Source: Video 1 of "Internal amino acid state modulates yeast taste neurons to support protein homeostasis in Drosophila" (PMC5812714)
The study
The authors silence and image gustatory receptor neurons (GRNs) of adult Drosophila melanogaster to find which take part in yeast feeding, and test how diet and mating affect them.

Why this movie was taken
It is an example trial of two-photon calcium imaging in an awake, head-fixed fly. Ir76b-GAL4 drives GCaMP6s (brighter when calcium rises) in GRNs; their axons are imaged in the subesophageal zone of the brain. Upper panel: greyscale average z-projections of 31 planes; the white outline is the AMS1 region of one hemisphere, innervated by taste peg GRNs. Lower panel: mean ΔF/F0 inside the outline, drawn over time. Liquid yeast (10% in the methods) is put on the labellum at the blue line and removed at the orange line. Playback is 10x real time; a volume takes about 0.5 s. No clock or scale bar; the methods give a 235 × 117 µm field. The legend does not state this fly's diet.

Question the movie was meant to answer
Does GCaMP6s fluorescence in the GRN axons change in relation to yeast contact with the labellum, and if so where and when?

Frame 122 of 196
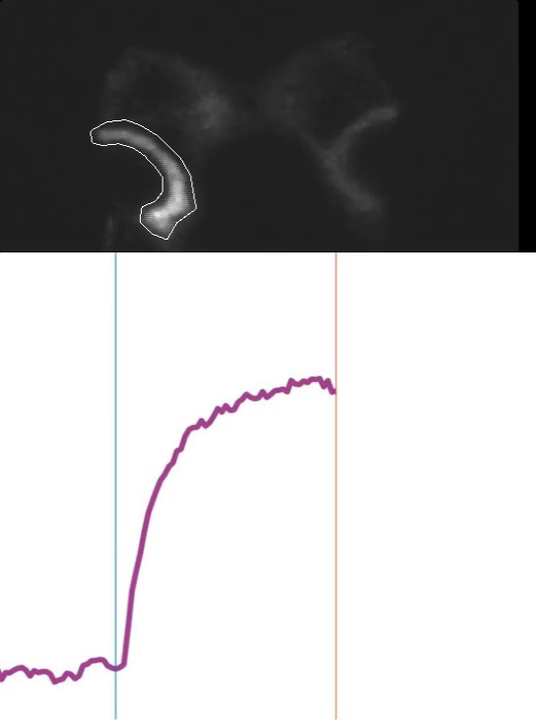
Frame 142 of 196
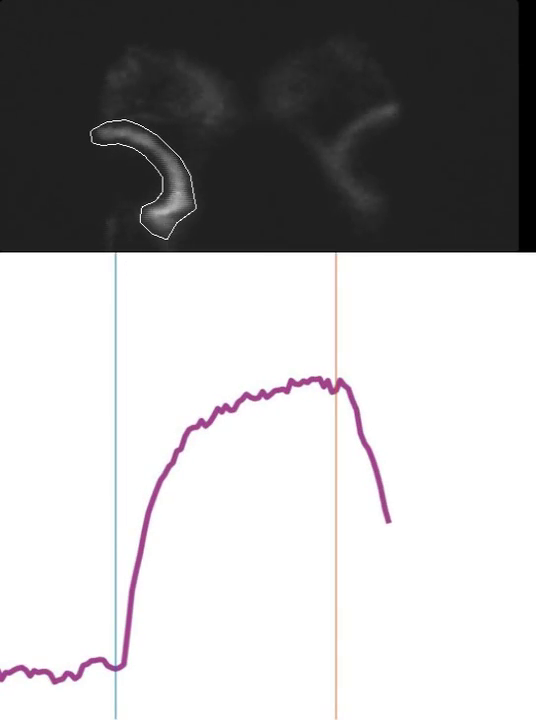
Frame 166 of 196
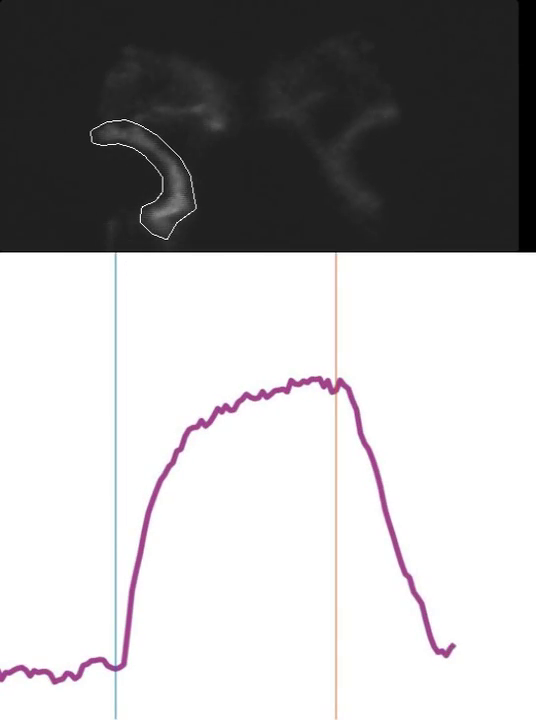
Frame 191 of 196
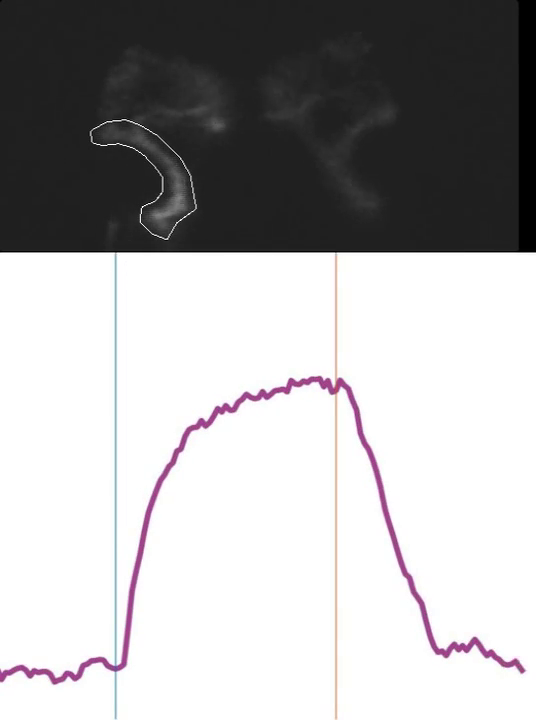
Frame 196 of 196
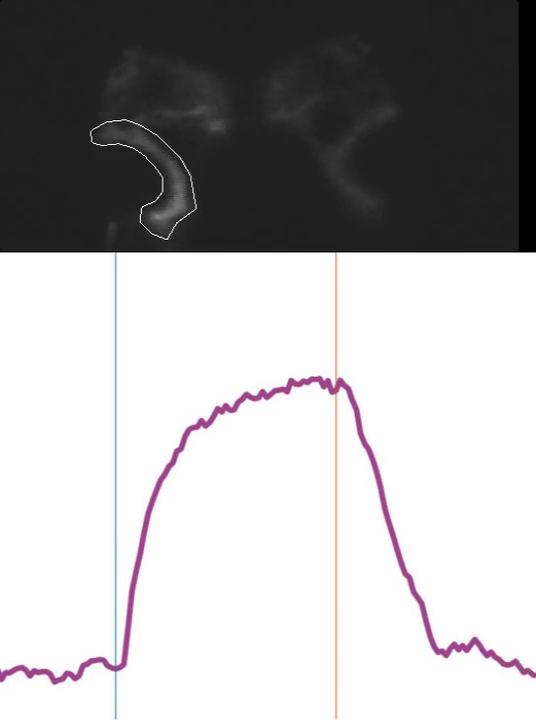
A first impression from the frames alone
A thin process and bright medial spot emerge about 12 s after yeast removal, while AMS1 is finishing its recovery. Seen: during contact this edge is diffuse. From about frame 158 a sharp line and a spot appear, are clear by frames 166-173 and persist to the end. On the other side a fainter line, with the opposite AMS1, comes to enclose a dark gap. A faint line was already traceable here before yeast. The time course is opposite to that of the pegs. Inference: another Ir76b-GAL4 class may be activated late, for example by swallowing of residual liquid (pharyngeal neurons), by loss of the stimulus (an off response), or by lobe closure or proboscis movement. Displacement of the brain bringing other axons into the 31 planes could explain it equally well, and the change on both sides fits either reading.

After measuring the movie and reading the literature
Second taste-axon pattern brightens after yeast is removed
In the one recording available, about 12 seconds after yeast is taken off a fly's mouthparts a thin line and a bright dot appear on one side of its brain taste centre, with a fainter line on the other; another group of taste axons becoming active is slightly favoured, but a shift of the brain in depth could not be tested.

One trial of one fly is all there is, and the test that would decide the matter, looking at the 31 planes separately, cannot be run on this averaged film. What follows is a lead.

The event is real in the pixels. About 12 s after yeast is removed, a fine line and a bright dot appear beside the outlined AMS1, with a fainter line and branch on the other side but no compact dot there. Spot contrast is above 20 grey levels in 19 of 19 volumes after frame 168 and in 0 of 103 before frame 155. Nothing there is saturated or spliced. Two details of the first description need correcting: the same areas also brighten diffusely during yeast, and the right-hand dark gap was dark from the start.

Is it calcium or movement? Against calcium, a nerve-like stub and a lateral patch dim 1.7-2.5 s before the spot midpoint. Small shifts remain after registration and the right upper lobe's pattern changes beyond noise. The right-hand counterpart is largely explained by a shift of 4-6 px. Late line contrast follows the lobe's vertical shift (r=0.89). For calcium, light is added while the flanks stay constant, and the rise takes 3.8 s, close to the same spot's rise at yeast onset. On the left no in-plane shift and rescaling rebuilds the pattern, while the opposite AMS1 is rebuilt almost perfectly. Fifteen baseline volumes match the late ones in landmark brightness and vertical position, yet have a spot contrast of 5.5 against 33.3. Movement in depth stays untested. I put calcium at about 55% and displacement at about 35%.

Which neurons, and why then, is inference. The line follows the border between pharyngeal and sensillar fields in Figure 2, and this driver labels many pharyngeal cells. Swallowed liquid could activate them; a labellar class with dorsolateral branches, such as Ir94e, is another candidate. A simple OFF response fits poorly, because known ones are immediate.

The paper does not report it. Only AMS1 and PMS4 are plotted, and the main traces stop about 10 s after removal, just before this event. The nearest known result is the paper's own immediate PMS4 rebound after water. What is left as new is the 12 s delay, after yeast, with this line-and-spot pattern. The unaveraged planes, repeat trials and camera record, if kept, would probably settle it.

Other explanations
1. Displacement, chiefly in depth or by tilt, bringing a labelled structure into the stack (about 35%). For: items 1-6 above; registration is in-plane and rigid only. Against: baseline volumes with matched landmarks lack the pattern, stub and patch end near pre-yeast values (stub 4.7-5.2 before, 4.6-5.0 late; patch 10.0-10.8, then 10.1-12.1), AMS1 shape is stable. Depth itself was not measured.
2. Unmasking as AMS1 and haze fade (under 5%). Absolute brightness rises, and at baseline with similar or lower haze the line is faint.
3. Within the calcium reading: a classic OFF response to yeast removal (about 10% of it). Known OFF responses and the source's own water rebound are immediate; this is about 12 s late. Residual liquid could delay the true offset, as AMS1 itself takes about 12 s to recover.
4. Within the calcium reading: swallowing, pharyngeal contact or mechanical activation, the leading trigger, wholly untested because no proboscis film is released.
5. Splice, frame repeat, display or saturation (under 2%): regular repeats, constant background of 32, no saturation there. The 4.3 grey-level frame change at frames 42-43 is far too early.

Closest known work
Nearest opened: PMC5812714 (source): same driver and preparation, immediate PMS4 rebound when water is removed. What is left as new: after yeast, about 12 s late, a line and spot pattern outside the AMS1 outline, in one trial. The spot lies at or near PMS4, so a separate region is not proven.
PMC10656072 (opened in passages): electrophysiological OFF responses of labellar neurons, sharp at offset. Differs: recorded at sensilla, no 12 s delay.
PMC11634064 (opened in passages): pharyngeal Ir94a/Ir94h neurons need IR25a/IR76b and respond to acids ex vivo; cites a removal-phase calcium response of sweet GRNs to lactic acid (Stanley 2021, not found in my search, not opened).
PMC10994663 (opened in passages): pharyngeal Ir60b GRNs respond to salt; no SEZ axon imaging seen.
PMC6181562 (opened in passages): Ir94e labellar GRNs respond weakly to low sodium; about 20% of flies had a large water response; no late event seen.
PMC9170244 (opened in passages): EM map; the low-salt/Ir94e group has 'distinctive dorsolateral branches'. Anatomy only.
PMC6185939 (opened in passages): Ir56d AMS1 and PMS4 responses; nothing matching seen.
PMC6579511 (opened in passages): acetic acid imaging; nothing matching seen.
I found no report of a delayed post-yeast axon response, in ten queries of open papers; that is a limited search.

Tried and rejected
A first shift-and-gain test was invalid because the drawn outline lay inside the window; repeated without it. Blur control: lower arm of the opposite AMS1 unchanged at 25-27 px, but upper arm apparently wider, 14.4 to 19.2 px, with its centroid moved about 2 px; profiles show a lower peak over similar flanks, so this does not count clearly either way. The sigmoid fit failed for the right line, and the line's yeast-onset fit (0.3 frames) is degenerate; neither is used. Lobe registration is noisy and depends on the window. Anatomy alone could not identify the class. An earlier draft miscounted the pharyngeal cells; corrected from a check.

